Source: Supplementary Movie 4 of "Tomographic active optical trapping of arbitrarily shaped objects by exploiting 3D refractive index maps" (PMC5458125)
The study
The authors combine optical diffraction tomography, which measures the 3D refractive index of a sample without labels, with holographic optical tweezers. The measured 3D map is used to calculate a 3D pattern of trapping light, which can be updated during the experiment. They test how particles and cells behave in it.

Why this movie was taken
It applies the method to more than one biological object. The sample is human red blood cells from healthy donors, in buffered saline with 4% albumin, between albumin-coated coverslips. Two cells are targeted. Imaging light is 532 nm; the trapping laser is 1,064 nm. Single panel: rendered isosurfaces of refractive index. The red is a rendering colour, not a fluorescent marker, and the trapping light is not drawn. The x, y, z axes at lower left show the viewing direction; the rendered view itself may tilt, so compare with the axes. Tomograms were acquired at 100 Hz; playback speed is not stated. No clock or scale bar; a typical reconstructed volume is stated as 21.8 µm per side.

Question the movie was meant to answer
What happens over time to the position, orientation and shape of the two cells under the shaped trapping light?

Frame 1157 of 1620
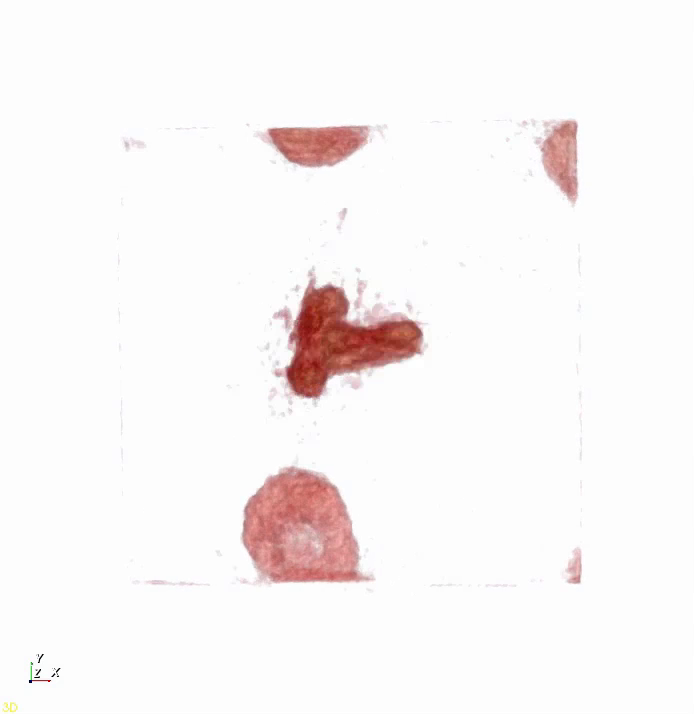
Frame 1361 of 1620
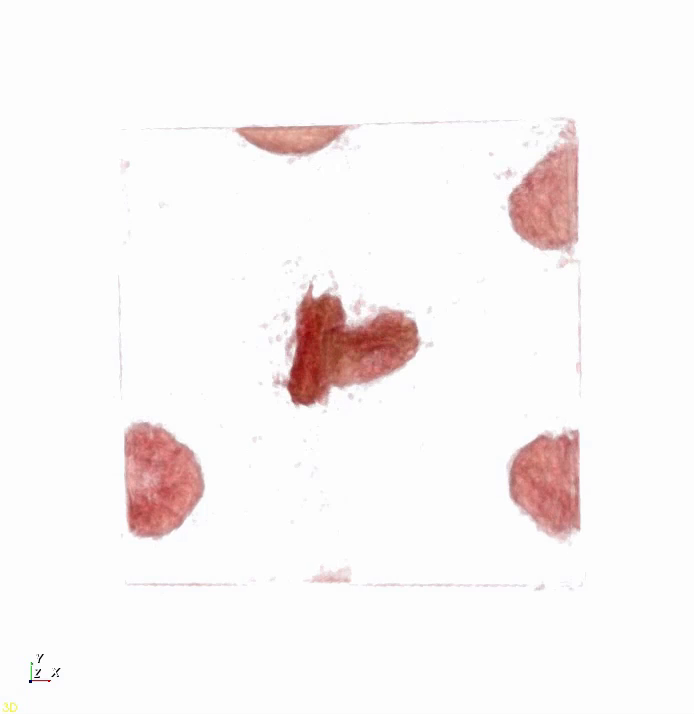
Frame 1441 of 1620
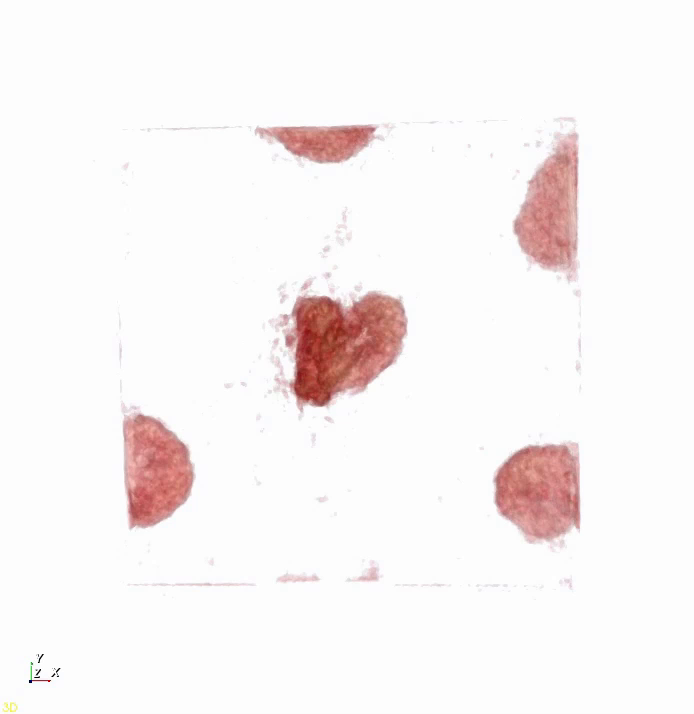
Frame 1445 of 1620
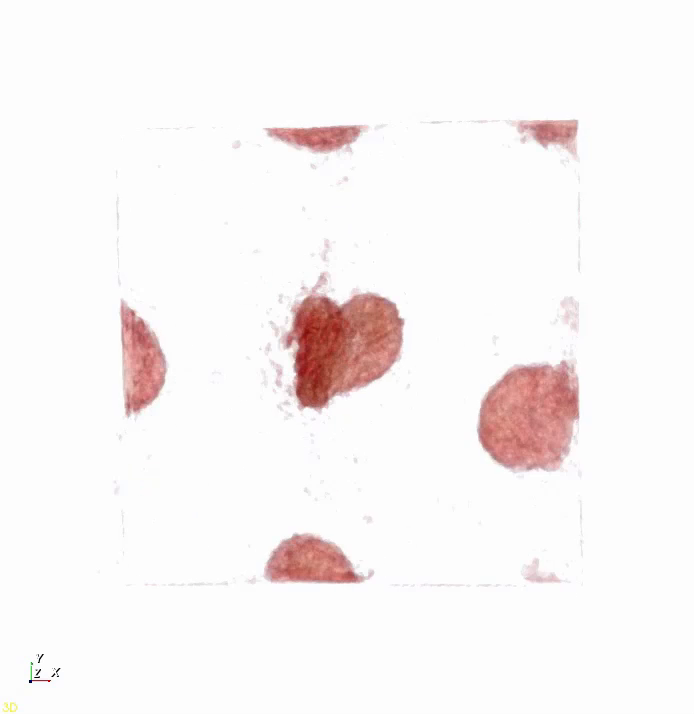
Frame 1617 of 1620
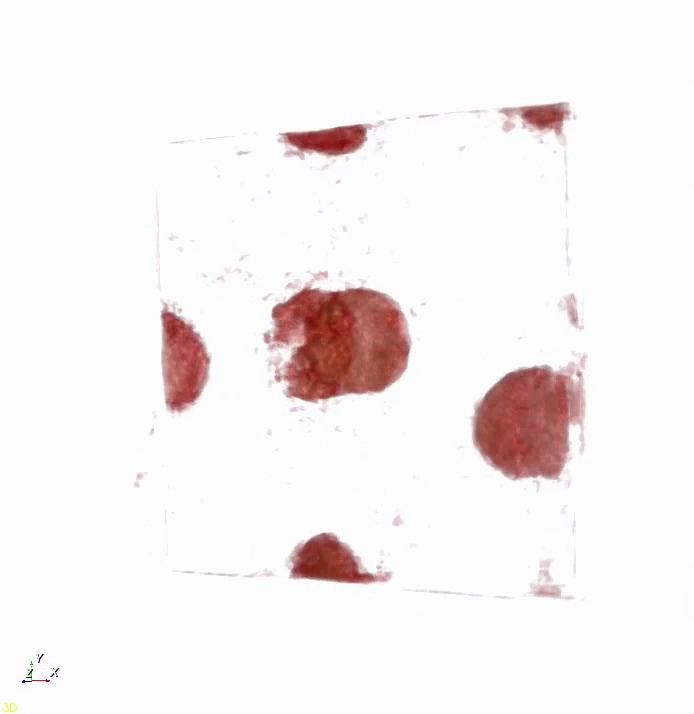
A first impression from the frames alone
Rotation alone may not explain the compact pair: the former stem cell seems to lose about 40% of its visible width at the join. Seen: at frame 1478, along z, the pair is about as wide as one disc is long (roughly 59 sheet pixels, about 5 µm on the typical scale). The upright cell takes up about 26 of these, leaving about 33 for a neighbour that looks pale and face-on and was about 57 long when free. Near-side-on views (frame 1524) show the upright cell filling most of the depth, with no clear second disc stacked beyond it. Established: red cells bend easily at nearly constant area and volume. Inference: a rigid face-on disc butted against an upright disc should give a much wider pair. The former stem cell may therefore be bent along its neighbour's face, giving an L or half-disc form, or the upright cell may be wrapped or indented by it. This would be real shape change, which my earlier notes attributed mostly to roll. Strong residual tilt about y, or index surfaces merging, remain possible.

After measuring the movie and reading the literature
A tilted, overlapping disc explains the narrow pair
Two trapped red blood cells end up looking too narrow as a pair, most likely because one of them lies tilted and partly over its neighbour: it shows nearly its full diameter when the view turns to face it, although a bend cannot be fully excluded.

The test that would settle this, segmenting both cells in the raw index map, cannot be run from a rendered movie. My substitute, fitting two model cells to the camera turn, failed when tried on synthetic data: a flat cell was fitted better as bent. I do not use it. There is one pair and one final tomogram.

Two red cells are assembled as a T and rolled so that one should face the viewer while the other stands on edge. The first reader saw that the final pair is too narrow for that and suspected bending or wrapping.

The narrowing is real. Along z the pair shrinks from 153 px at frame 1318 to 115 px at frame 1495. Only 59-71 px of the pale cell show beyond the dark one, against 93-96 px when it lay free and face-on: a loss of 25-38%.

The likely cause is ordinary. Frames 1498-1618 are a camera turn around a fixed tomogram. When the view faces the pale cell, its far limit appears as the edge of a darker band where the cells overlap, and its width is 105-107 px in upper rows in 6 of 7 views. Lower rows agree less well (4 of 7). When the view meets its edge, it looks like a straight slab (by eye; automatic width was noisy), and the pair is narrowest.

The paper's own x-z slice of this step is the strongest evidence. It shows a diagonal body about 8 µm long, from above the upright cell, through a neck like a red cell's dimple, to the right-hand lobe (Fig. 4h; Supplementary Fig. 2h). That is close to what the reader said would refute the idea: a disc of normal diameter, tilted about y and partly above its neighbour. The figure also shows a wider target pair, while the text calls the result one face-on and one edge-on.

Against my reading, the two halves of the diagonal differ in slope by about 30 degrees. That may be a mild bend, or a dimpled section with poor axial resolution. A folded arm lying on the neighbour could also make a dark band, so the facing views alone do not exclude a fold.

I put tilt plus overlap at 75% as main cause and a strong fold at 13%. Seen: the narrowing, the recovered width, the diagonal slice. Untested: why the cell stopped short of face-on. The result is a projection effect already plotted in the source, though not described there.

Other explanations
1. Strong fold (L or half-disc along the neighbour): about 13%. For: red cells bend easily; forced-L fits are as good as flat (0.0969-0.0992 v 0.0978) and the fit cannot tell them apart. Against: straight slab edge-on by eye; continuous diagonal with a central neck in the slice.
2. True loss of size: about 2%. Against: 105-107 px when faced. The short model fitted worst (0.1125), but that method is not validated.
3. Different cell assignment in the slice (diagonal is the upright cell, only the right lobe is the stem): about 7%. Against: a bright seam separates the diagonal from the left lobe.
4. Merged index surfaces or axial artefact as main cause: about 3%. For: a ragged hole in the upright cell. Against: clean outer arc of the pale cell, rms about 1 px.
Not a rival to tilt but an addition: mild bend of about 30 degrees at the dimple, about 35%. For: kink in the slice. Against: a biconcave section with poor axial resolution looks alike; slice position is not stated.

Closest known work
Nearest: PMC5458125 (source, opened): the same pair, and its x-z slice plots the tilted overlapping cell without comment. What is left as new is only the description and the estimate of how the width is lost.
PMC10368044 (passages opened): simulated red-cell tilt in a triple-beam trap varies between edge-on and flat with beam position; same partial tilt, but one cell, no neighbour.
PMC5554189 (passages opened): adhering red-cell doublets with parachute, male-female and sigmoid contact zones; same idea of bending at contact, but caused by dextran or fibrinogen.
PMC8626468 (abstract only): precise orientation with several traps is difficult and traps slip off.

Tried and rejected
- Two-cell model fits: the upper rows gave a 108 px straight cell at -37 degrees in two seeds, but the middle rows did not, bent models fitted as well, and the synthetic check failed for flat truth (short runs of 55 s, with role swapping between the cells). Dropped as evidence.
- Back-projection of the camera turn: outer wedge outline only; the inner boundary is hidden by shading and saturation.
- Automatic edge-on slab width: too noisy to prove straightness.
- Side-on silhouettes at frames 1525-1543 and 1588-1609 are contaminated by bystander cells.
- Facing-view edge detection failed at frame 1618 and in lower rows of 1552 and 1555.

